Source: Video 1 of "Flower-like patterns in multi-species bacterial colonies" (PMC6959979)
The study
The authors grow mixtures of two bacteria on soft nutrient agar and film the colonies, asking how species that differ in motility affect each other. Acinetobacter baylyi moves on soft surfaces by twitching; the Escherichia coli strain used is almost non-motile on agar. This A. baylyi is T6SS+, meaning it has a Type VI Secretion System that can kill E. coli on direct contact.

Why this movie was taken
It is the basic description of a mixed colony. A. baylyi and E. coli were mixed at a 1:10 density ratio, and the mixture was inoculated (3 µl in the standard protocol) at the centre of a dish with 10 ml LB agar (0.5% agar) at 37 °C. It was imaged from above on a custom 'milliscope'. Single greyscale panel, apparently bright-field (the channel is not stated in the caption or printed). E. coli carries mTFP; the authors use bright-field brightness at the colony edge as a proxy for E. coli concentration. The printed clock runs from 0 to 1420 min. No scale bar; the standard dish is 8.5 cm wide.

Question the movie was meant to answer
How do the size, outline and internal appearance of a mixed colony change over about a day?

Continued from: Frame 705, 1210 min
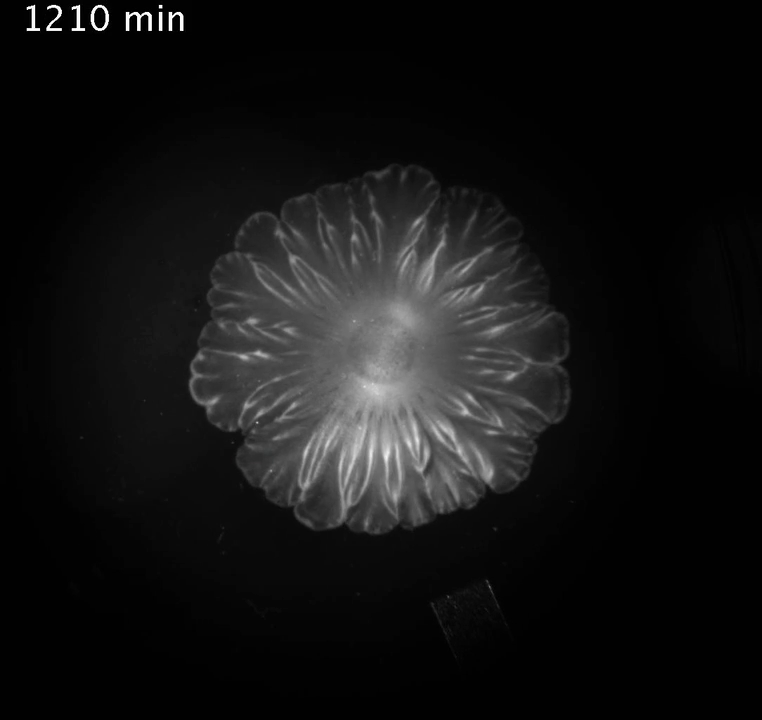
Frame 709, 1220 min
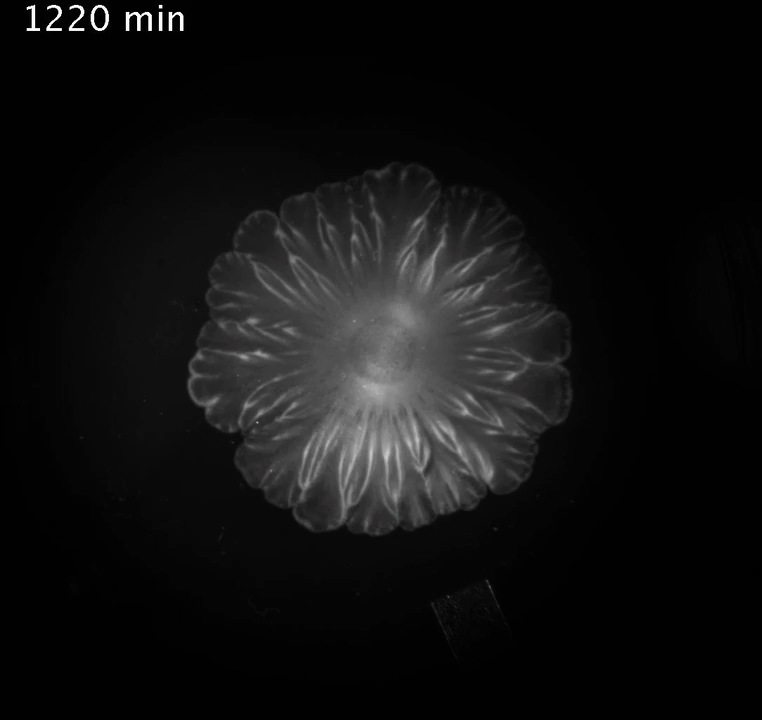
The mixed community continues its slow advance without visible repatterning. The petals step outward by a barely resolvable amount, widening the colony by just under 1% in 10 minutes, which matches the established pace. *A. baylyi* at the margin are therefore probably still twitching onto usable agar. Behind the front, every streak, loop and cleft I can follow keeps its place and shape, so the older interior is effectively fixed on this timescale.

The centre and the streaks around it dim together, but this is unlikely to be a wave of T6SS killing. Killing needs contact between the species, so it should act mainly at their boundaries and change the contrast there; instead, regions of different age and density fade at once with their pattern intact. A lighting or haze change, largely undoing the brightening at 1170 min, explains this better. Any real loss of *E. coli* over these minutes is too small to separate from it.

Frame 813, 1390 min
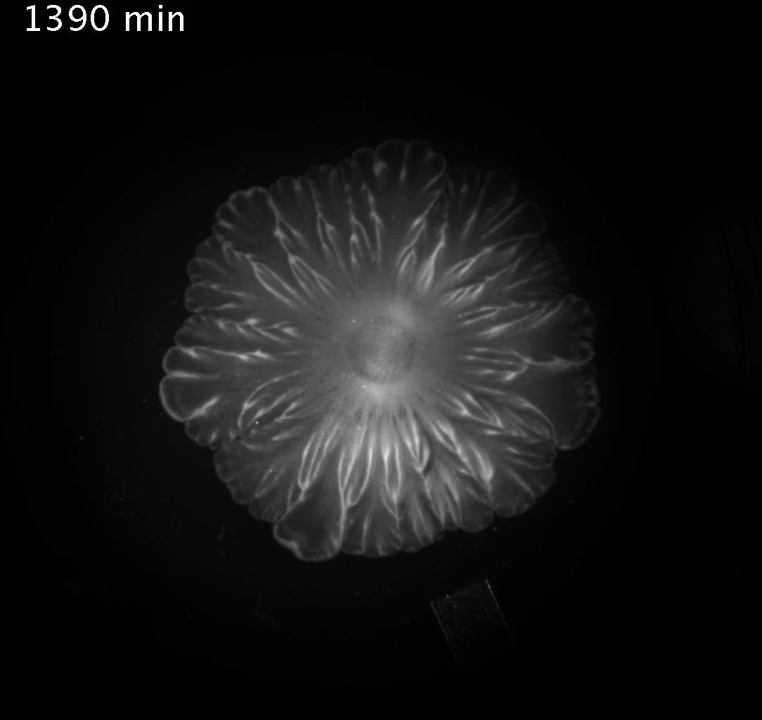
The mixed community keeps its long-held radial pace, widening by about 13-14% and enlarging its area by nearly 30%, while its petals subdivide. Even after 23 hours, *A. baylyi* at the edge probably still find nutrients and usable agar. The top petal's small dents have deepened into separate lobes with short dense streaks behind them. The broad right-hand petals become scalloped, and the lower left petal flares outward and turns notched. This supports the idea that widening petals become unstable and make new slow spots. If brightness reports *E. coli*, survivors carried in the rim probably collect at these spots and are left as streaks, although folding could look the same.

The deep lower left cleft confirms local stalling: its base stays put while the flanking petals close beyond it, leaving a small dark gap that is probably uncolonised agar. Older streaks and loops keep their positions, so any T6SS killing at their boundaries still does not visibly erase them.

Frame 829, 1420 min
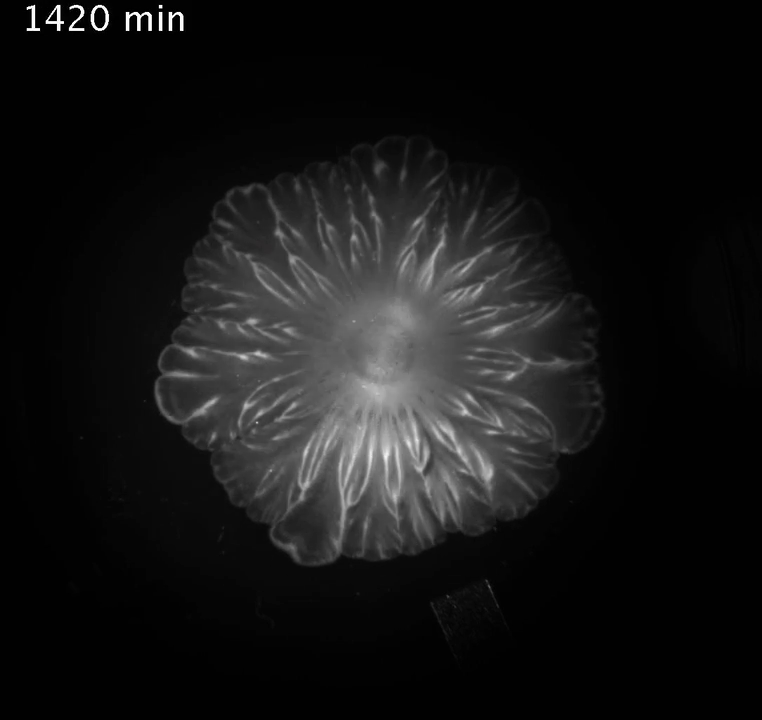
The mixed community ends the day still expanding, about 2% wider and 4% larger in area over these 30 minutes, close to its long-held radial pace. *A. baylyi* at the rim are therefore probably still twitching onto usable agar, with no sign of exhausting it. The petals advance while their small lobes persist, and the lower left petal's notch remains clear. Streaks and loops farther in stay fixed, so the front is still where new pattern is made.

The oldest central zone loses its fine speckle and looks smoother at the end, while nearby streaks keep their shape. Haze or surface moisture could explain this, so I would not read it as killing or regrowth.

Over the day, a round drop filled in, spread and became a petalled colony recording its front's history. If brightness reports *E. coli*, survivors gathered at slow spots probably shaped those petals; confirming this needs species-specific images and non-killing controls.

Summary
Two bacteria share one colony: *A. baylyi*, which twitches and can kill on contact with its T6SS, and *E. coli*, which barely moves but began tenfold more abundant. From about 60 to 230 min the mixture filled in the original drop, as growth outpaced any losses. The front began creeping outward between 230 and 240 min and reached full speed by about 270 min, probably driven by *A. baylyi* twitching onto fresh agar. A thin bright rim appeared at 430–450 min and shallow dents at 460–490 min, while the radial speed fell by about a third between 300 and 600 min; it then stayed nearly constant to 1420 min. The dents deepened into scallops by 580 min and petals by 760–960 min, with dense radial streaks left behind slow edge segments. From about 1140 min, broad petals subdivided while narrow lobes were overtaken. Older streaks stayed put, so the interior preserves the front's history. If brightness reports *E. coli*, survivors probably collected at slow spots and held them back, while *A. baylyi*-rich petals advanced. Neither the species nor the killing is visible directly.

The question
The movie answers clearly for size and outline. The colony grew from a compact drop to roughly 10–11 times its early width, spreading from about 240 min and still advancing at 1420 min. Its outline was circular at 400 min, scalloped at 580, petalled at 960 and subdivided by 1170–1420 min. For internal appearance the answer is clear on pattern: a disc without streaks at 400 min gained radial streaks that later branched, closed into loops and stayed in place (960, 1170 and 1420 min). It is only partial on composition, because brightness also varies with lighting and thickness. This single colony cannot show what causes the petals. In a companion movie on 0.75% agar with the species inoculated apart, *A. baylyi* alone spread with a round, dim, smooth edge, the much brighter *E. coli* spot barely spread, and petals formed only beyond that spot. That supports a need for *E. coli* and the brightness proxy, without testing the T6SS.

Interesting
1. The front slowed by about a third between 300 and 600 min, as the rim brightened and scalloped, then kept its speed while the edge changed from scallops to petals. *E. coli* drag at the rim could explain the slowing, but *A. baylyi* alone also slowed in the companion movie, so nutrients or drying agar could too. I am confident of the speeds, unsure of the cause. Comparing edge speed with and without *E. coli* on the same agar, with pilus mutants and varied nutrients, would test it.

2. Wide petals split again late (1140–1390 min), which suggests that a petal becomes unstable above a certain width. The splitting is clear; a threshold width is a guess. Measuring petal width at splitting across many colonies, agar stiffnesses and starting ratios would test it.

3. Streaks and loops persist for hours, and the deep lower left cleft nearly stalls. A two-label companion movie (1:1 ratio, 1% agar) shows one species filling the interior and the other concentrated in the branches and seams, where its signal strengthens for hours; the second is probably mTFP *E. coli*. The streaks may then be refuges where only boundary cells meet T6SS attack, although folding or thick biomass could add to their brightness. I am confident they persist, moderately confident they hold *E. coli*, unsure they are refuges. Viability staining, height maps and a T6SS-deficient strain would separate these.

